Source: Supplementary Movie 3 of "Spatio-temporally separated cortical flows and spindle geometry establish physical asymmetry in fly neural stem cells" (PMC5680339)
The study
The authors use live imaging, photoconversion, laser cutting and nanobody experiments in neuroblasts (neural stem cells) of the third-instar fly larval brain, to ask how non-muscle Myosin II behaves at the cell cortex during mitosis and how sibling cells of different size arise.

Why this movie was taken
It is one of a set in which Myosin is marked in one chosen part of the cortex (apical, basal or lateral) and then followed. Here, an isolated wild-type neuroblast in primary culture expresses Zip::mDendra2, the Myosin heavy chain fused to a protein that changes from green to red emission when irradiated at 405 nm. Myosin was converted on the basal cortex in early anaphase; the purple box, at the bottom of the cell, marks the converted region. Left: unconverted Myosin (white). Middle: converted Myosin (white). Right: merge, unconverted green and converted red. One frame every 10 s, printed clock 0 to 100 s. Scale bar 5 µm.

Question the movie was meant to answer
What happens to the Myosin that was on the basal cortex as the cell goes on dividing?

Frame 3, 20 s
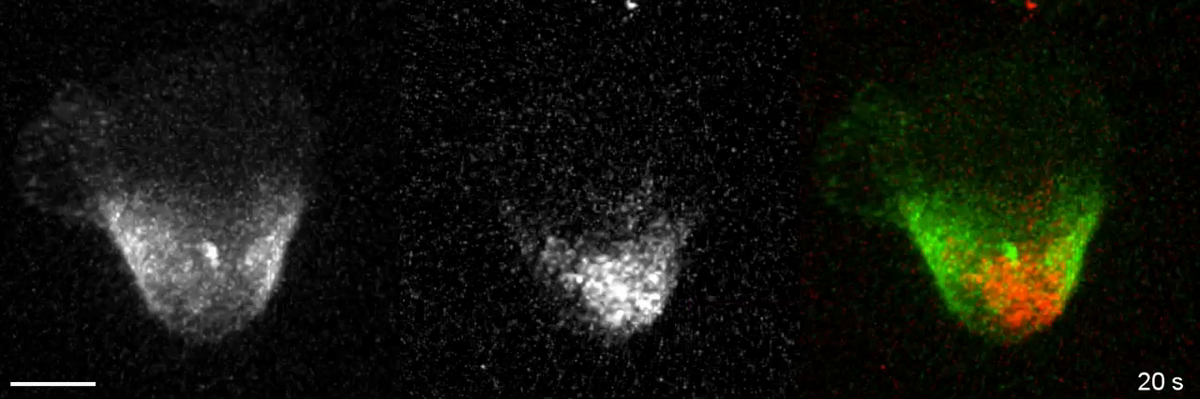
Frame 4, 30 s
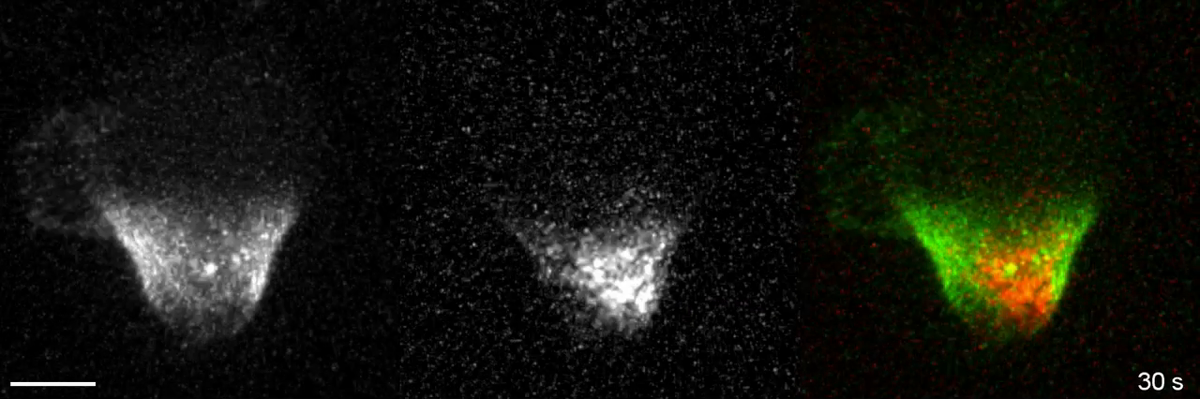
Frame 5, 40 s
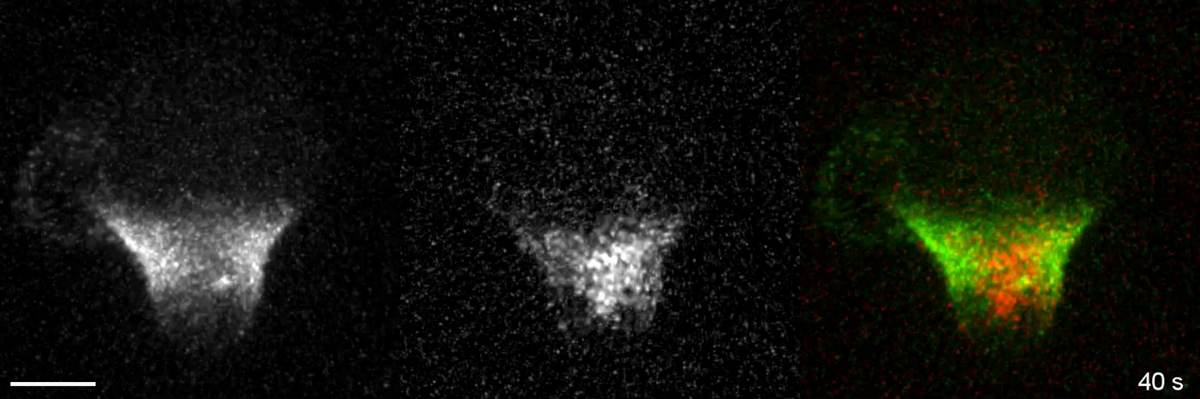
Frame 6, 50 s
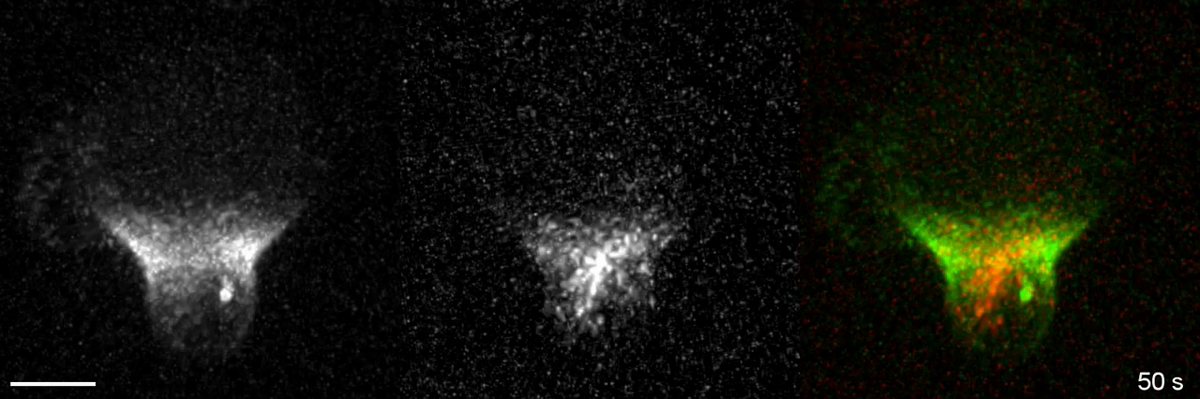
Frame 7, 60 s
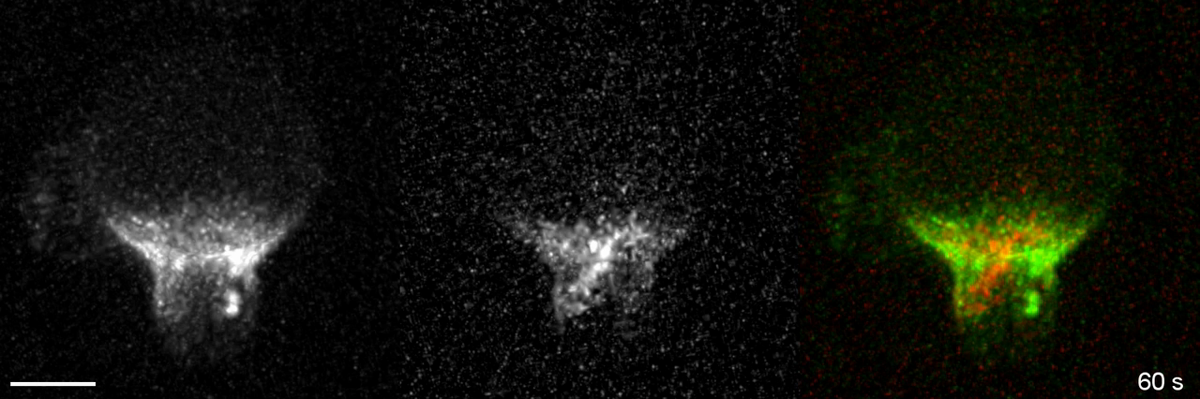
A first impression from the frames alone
Converted basal Zip and the compact Zip body drift sideways in opposite directions, suggesting a rotational (torsional) component to the flow. Seen: at 0-10 s the converted pool lies off-centre on one side of the division axis. At 40 s it is near the axis. At 50-60 s its main track lies on the opposite side of the bud and slants into the band. By eye the shift is about 2 µm. Over about the same period the compact Zip body drifts by a similar distance the opposite way. At 80 s a new converted clump sits at the flank farthest from where the pool began. Established: chiral, counter-rotating cortical flows occur in some other dividing cells, such as early C. elegans blastomeres. Inference: if the two structures lie on opposite faces of the bud, rotation about the division axis would move them in opposite directions in projection and would shear an axial pool into an oblique track. Pure pole-to-furrow flow predicts neither. Faster clearing of one side of the pool, a tilt of the bud, or unrelated movement of an internal body would look similar.

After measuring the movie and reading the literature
Marked Myosin drains sideways; twisting not shown
In the one dividing fly neural stem cell that could be tested, the marked Myosin shifts to the other side of the small bud, largely because one side empties first, and the bright body used as evidence for twisting moves the opposite way along the cell from the flowing Myosin.

The twist cannot be tested directly: the movie is a projection, with no depth and one cell. The one available stand-in, the compact Zip body, came out against it.

As a neuroblast divides, Myosin leaves the basal cortex and gathers at the furrow. The first reader saw the marked pool and the Zip body drift in opposite sideways directions and proposed a twist.

Both drifts are there in this cell (1 of 1). The pool in the bud goes from +0.9 to -0.6 µm across the midline between 30 and 60 s; the body goes from -0.2 to +2.2 µm by 70 s. Bud tilt is too small to explain this, and an attached neighbour that keeps its sideways position argues against the whole cell rolling.

Loss or movement? Probably both. The right half of the whole pool fell from 10231 to 5969 between 30 and 50 s while the left rose from 5155 to 6982. Right-side loss alone gives about 63% of the changed share. The left rise, 30-40%, survives moving the midline. It is softer in the bud alone: from 20 s it is only 17%, or nil with a shifted midline. Brightness also rose 15% between two earlier frames without new conversion. So sideways transfer is likely, but its size is uncertain.

The body does not show the far cortex turning. It travelled 3.3 µm basally while marked Myosin moved apically, its sideways steps do not match the pool's (r = -0.12, n=6), and it turned back after 70 s. Where it sits is untested.

Best account, mostly inference: a pool labelled off-centre cleared from one side first, the remainder draining obliquely to the furrow. The dark zone opening at lower right is seen; why it opens there is not known. Twisting stays possible: converted fraction falls at the right neck. Against it, the fraction above the band does not fall on the right, and the shift later reverses.

Fig. 2b shows this cell without comment; in Fig. 2e an off-centre patch in a second cell stays on its flank. Supplementary Fig. 2c computes flow from the axial coordinate alone, and 2m scores 33 basal conversions only for reaching the equator, so the paper neither reports nor excludes sideways motion. The nearest mechanism is rotational flow in C. elegans, where counter-rotation was tied to symmetric division. What is new is one unreported sideways redistribution. The authors z-scanned these cells, so near and far faces could be separated.

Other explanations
1. True torsion of the bud cortex relative to the mother (about 15%, 1 of 1 cell compatible, 0 of 1 showing opposite faces or handedness). For: left share rises, left total rises, oblique track, right-neck converted fraction falls (0.52 to 0.31, frames 4 to 8). Against: no depth; body fails on axial direction and timing; above the band the right half does not lose converted fraction (0.38 to 0.40); the shift reverses after 60-70 s; texture tracking gave nothing usable.
2. Rigid roll of the whole cell (about 5%). Against: the attached cell keeps its x position within 0.3 µm in frames 2-7 (crop-limited). It slides about 2.5 µm basally.
3. In-plane tilt or bending as main cause (under 10%). The bud midline moves under 0.3 µm in frames 2-8, and a fixed midline gives the same result.
4. Noise, bleaching, scaling or projection as the sole cause (about 5%). The centroid shift is many times its SEM and halves change in opposite directions; but the size of the left gain could be partly this.
5. Pure symmetric pole-to-furrow flow (under 5%): should keep the left share constant; it went 0.335 to 0.565.

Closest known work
Nearest in the same cell type: PMC5680339 (source; opened): same cell, axial flow only.
Nearest for the mechanism: PMC7394549 (opened, passages): counter-rotating chiral flows in C. elegans AB-lineage divisions and net-rotating flows in P/EMS, by PIV over many cells; it concludes that symmetric division is required for counter-rotation, which argues against a simple transfer to this asymmetric division.
PMC6803361 (opened, passages): rotational cortical flow induced by compression in the C. elegans zygote; different cell and load.
PMC8641948 (opened, passages): neuroblast actomyosin, apical then basally directed movement; no rotation in passages retrieved.
PMC8174105 (opened, passages): neuroblast membrane, apical then basal movement; no rotation in passages retrieved.
PMC4269833 (listed, not opened): active torque in the C. elegans cortex.
Left as new: only an unreported sideways redistribution of basal Myosin in one projected cell. Seven title/abstract searches found no neuroblast report.

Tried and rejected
Tile cross-correlation of texture between 10 s frames: displacements hit the search limits and changed sign between neighbours; not used. Movie 2 left/right red fraction: outer quarters stay similar until late (0.45/0.48 frame 10, 0.54/0.52 frame 14), but late frames vary more (0.59/0.49 frame 20) and near-uniform label would hide rotation. Movie 4: patch compacts on its own flank. Movie 1: 30 s intervals. Movie 7: laser cut, Myosin outlines only. My first draft called the left gain genuine and robust from frame 4 in the bud; from frame 3 that gain is small, so I replaced it with whole-pool accounting. It also cited a falling converted fraction in the right band; that holds at the neck, not above it. Per-row midlines above y290 in a check were spoiled by the attached cell.

